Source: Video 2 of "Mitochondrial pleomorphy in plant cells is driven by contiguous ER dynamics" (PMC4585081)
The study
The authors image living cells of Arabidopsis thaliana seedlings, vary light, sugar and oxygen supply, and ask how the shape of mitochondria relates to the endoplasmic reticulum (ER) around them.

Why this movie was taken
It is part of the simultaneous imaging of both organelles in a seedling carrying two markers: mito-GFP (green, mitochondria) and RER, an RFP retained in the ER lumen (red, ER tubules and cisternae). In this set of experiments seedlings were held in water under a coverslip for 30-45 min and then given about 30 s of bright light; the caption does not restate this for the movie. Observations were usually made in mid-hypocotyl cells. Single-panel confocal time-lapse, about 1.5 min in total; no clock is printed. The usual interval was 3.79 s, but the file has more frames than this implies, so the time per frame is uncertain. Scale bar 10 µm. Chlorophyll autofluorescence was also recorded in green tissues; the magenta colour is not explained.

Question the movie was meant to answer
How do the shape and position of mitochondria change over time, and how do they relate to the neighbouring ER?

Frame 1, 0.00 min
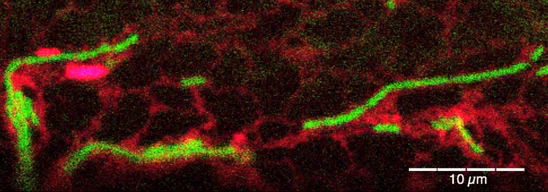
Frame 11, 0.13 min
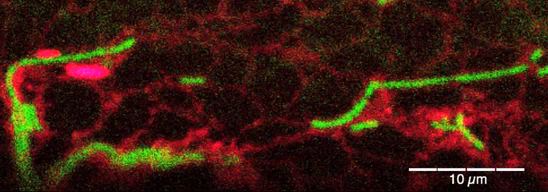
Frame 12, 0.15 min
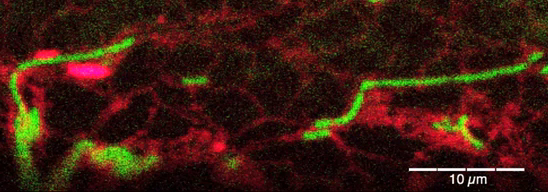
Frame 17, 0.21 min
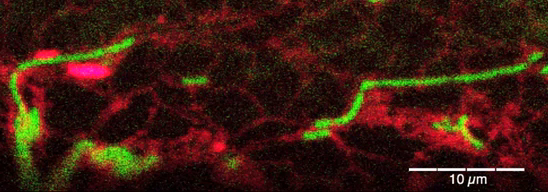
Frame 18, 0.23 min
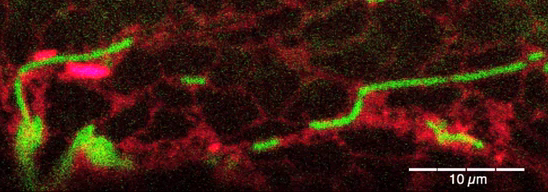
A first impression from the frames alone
Both break sites are marked by mito-GFP dips from the first scan, long before the organelle parts. Seen: two dips are present in scan one at about 60% of flanking signal. They keep their position along the organelle through bending and sliding, and partings occur at or next to both (frames 36-54 and 66-72). The notch falls to about 30-40% well before parting. The pieces (about 5, 8 and 6.5 µm) match the spacing already present and do not visibly shorten or round up. Known: fission normally tightens a constriction, but matrix GFP cannot separate a constriction from two abutting mitochondria. Inference: the long form may be a chain of pre-set units, either stalled divisions or end-to-end docking without matrix mixing. 'Elongation' would then not mean one continuous body.

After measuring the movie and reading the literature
Break points are visible before mitochondria split
In one plant cell, all three mitochondrial splits that could be followed happened at notches already visible beforehand, but two equally deep notches on a neighbour stayed unbroken, and the source paper already marks the two main notches as likely break points.

A roughly 20 um mitochondrion in one Arabidopsis cell comes apart into three pieces. The first reader noted that both break points are already dim in the first scan; that is correct. Whether the dims are unfinished divisions or joints between docked mitochondria cannot be tested here, because that needs matrix photoconversion or an outer-membrane marker.

The file holds only 20 real scans. Matrix GFP dips at 5.7 um (0.66 of shaft signal) and 13.6 um (0.55) in scan 0. The second dip deepens unevenly to about 0.2, refills to 0.44, and parts in scan 11. The first stays at 0.62-0.73 in scans 0-3, does not visibly deepen, becomes a sharp corner, and shows loose ends from scan 6. Spacing shifts by at most about 0.7 um and the freed rods do not round up. Dip 2 stands far outside the other minima along the shaft; dip 1 is recognised by recurring at one place.

Counting the cell: 3 of 3 partings that could be followed were pre-marked, the third being a lower-right mitochondrion whose dip was seen for five scans before it broke. Against a strong rule, only 3 of 5 deep persistent dips parted. The bent top-left mitochondrion carries two dips, as deep as 0.26-0.62, for 12 scans without breaking. The legend says left-side mitochondria divide later, so those may simply not have broken yet. A dip shows where a break may come, not when.

On mechanism, evidence is split. Two separate pieces touching in scan 17 give 0.43, and a blur model cannot tell a small gap from a thin neck. At 2 of 3 junctions the sides differ in brightness before and after parting, which suggests separate units or merely different thickness; at dip 2 they match and shift together while the notch is deep. I favour ordinary constriction at dip 2 and leave dip 1 undecided. ER signal marks dip 2 only in scans 3-5.

The source paper already holds the core point. Figure 3D, from this movie, places arrowheads on dip 1 (panel 1) and dip 2 (panels 2 and 3) before they part, and the text says narrowing preceded every fission. Movie 3 shows the same with longer necks and snap-back. Moss constrictions that do not always divide are published, as is matrix constriction before division in neurons. What is left is a depth record, a third pre-marked break and a counter-case, all from one cell.

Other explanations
1) Docked separate mitochondria (pre-set units): about 25% for dip 2, 45% for dip 1. FOR: in scan 17 two pieces that arrived separately touch and give a dip of 0.43 (n = 1 contact). Unit A is brighter and wider than B while joined (1528 vs 1165) and stays brighter after parting (1381 vs 1033, scan 9). The freed end of A slides past the end of B in scans 6-8. Lower right: the two parts differ before (937-1126 vs 1301-1436) and after parting (967 vs 1392). AGAINST: different diameter explains this equally well; B is also bright beside dip 1, so there is no clean step; B and C match.
2) Stable constrictions with no fission imminent: about 15% as the state of the dips that later part; it fits the 2 of 5 that do not. FOR: top-left dips at 0.26-0.62 over 12 scans unparted. AGAINST: 3 of 3 followed partings were at dips. The movie ends, so later parting there is not excluded; the movie legend says left-side mitochondria divide later.
3) ER tubule squeezing the site: about 25% as a contributor, not exclusive. Red at dip 2 exceeds the flanks in scans 3-5 (104 at most vs about 64), but is near them in scans 0-2 and below them in scans 6-10 (49-63 vs 65-72). It is not a constant mark.
4) Noise, focus or splice: under 5%. Dips recur at the same place over scans with steady background.

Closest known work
NEAREST, opened: PMC4585081 (source). Same organelle, both sites marked before parting. Left over: the depth record, the third pre-marked break, the two unparted dips.
PMC4688345 (opened in passages): moss; a third of 51 images show elongated mitochondria with constriction sites, 88% of the sites with ER, and constrictions do not always lead to fission within minutes. So the mix of parted and unparted sites is also known. Differs in species; no depth record in the passages read.
PMC5472732 (opened in passages): repeated, reversible matrix constriction before division in neurons, with inner and outer membranes separating there. Same kind; those sites relax and bulge, whereas most dips here persist.
Abstract openings only, not opened: PMC3981180, signals spread between contiguous mitochondria without matrix protein exchange, the docking idea in animal cells; PMC12215465, stable yeast constrictions mediated by Dnm1 and without ER contact; PMC9725753, ER-linked nodes holding fission and fusion machinery.

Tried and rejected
Treating 114 frames as time points: rejected, 20 distinct scans. Random minima: rejected by recurrence at one place, though dip 1 in single scans overlaps the lowest noise minima. ER as a constant mark of dip 2: rejected. Brightness difference as proof of separate matrices: not decisive. Blurred-rod model to tell a neck from a gap: cannot discriminate, and its notch is narrower (0.44-0.68 um) than the measured 0.8-1.1 um. Dips as predictors of when a break comes: rejected. Dip 1 in scans 4-8 is unreliable because the path crosses a corner or overlap; in scan 7 it starts partway along unit A. Top-left path starts differ in scans 14-19, so only spacing and depth were used. A shallower top-left dip 2.2 um from the tip (0.6-0.87) was not scored because neighbours overlap it after scan 13. Docking search returned off-topic papers, so absence from print is not shown.

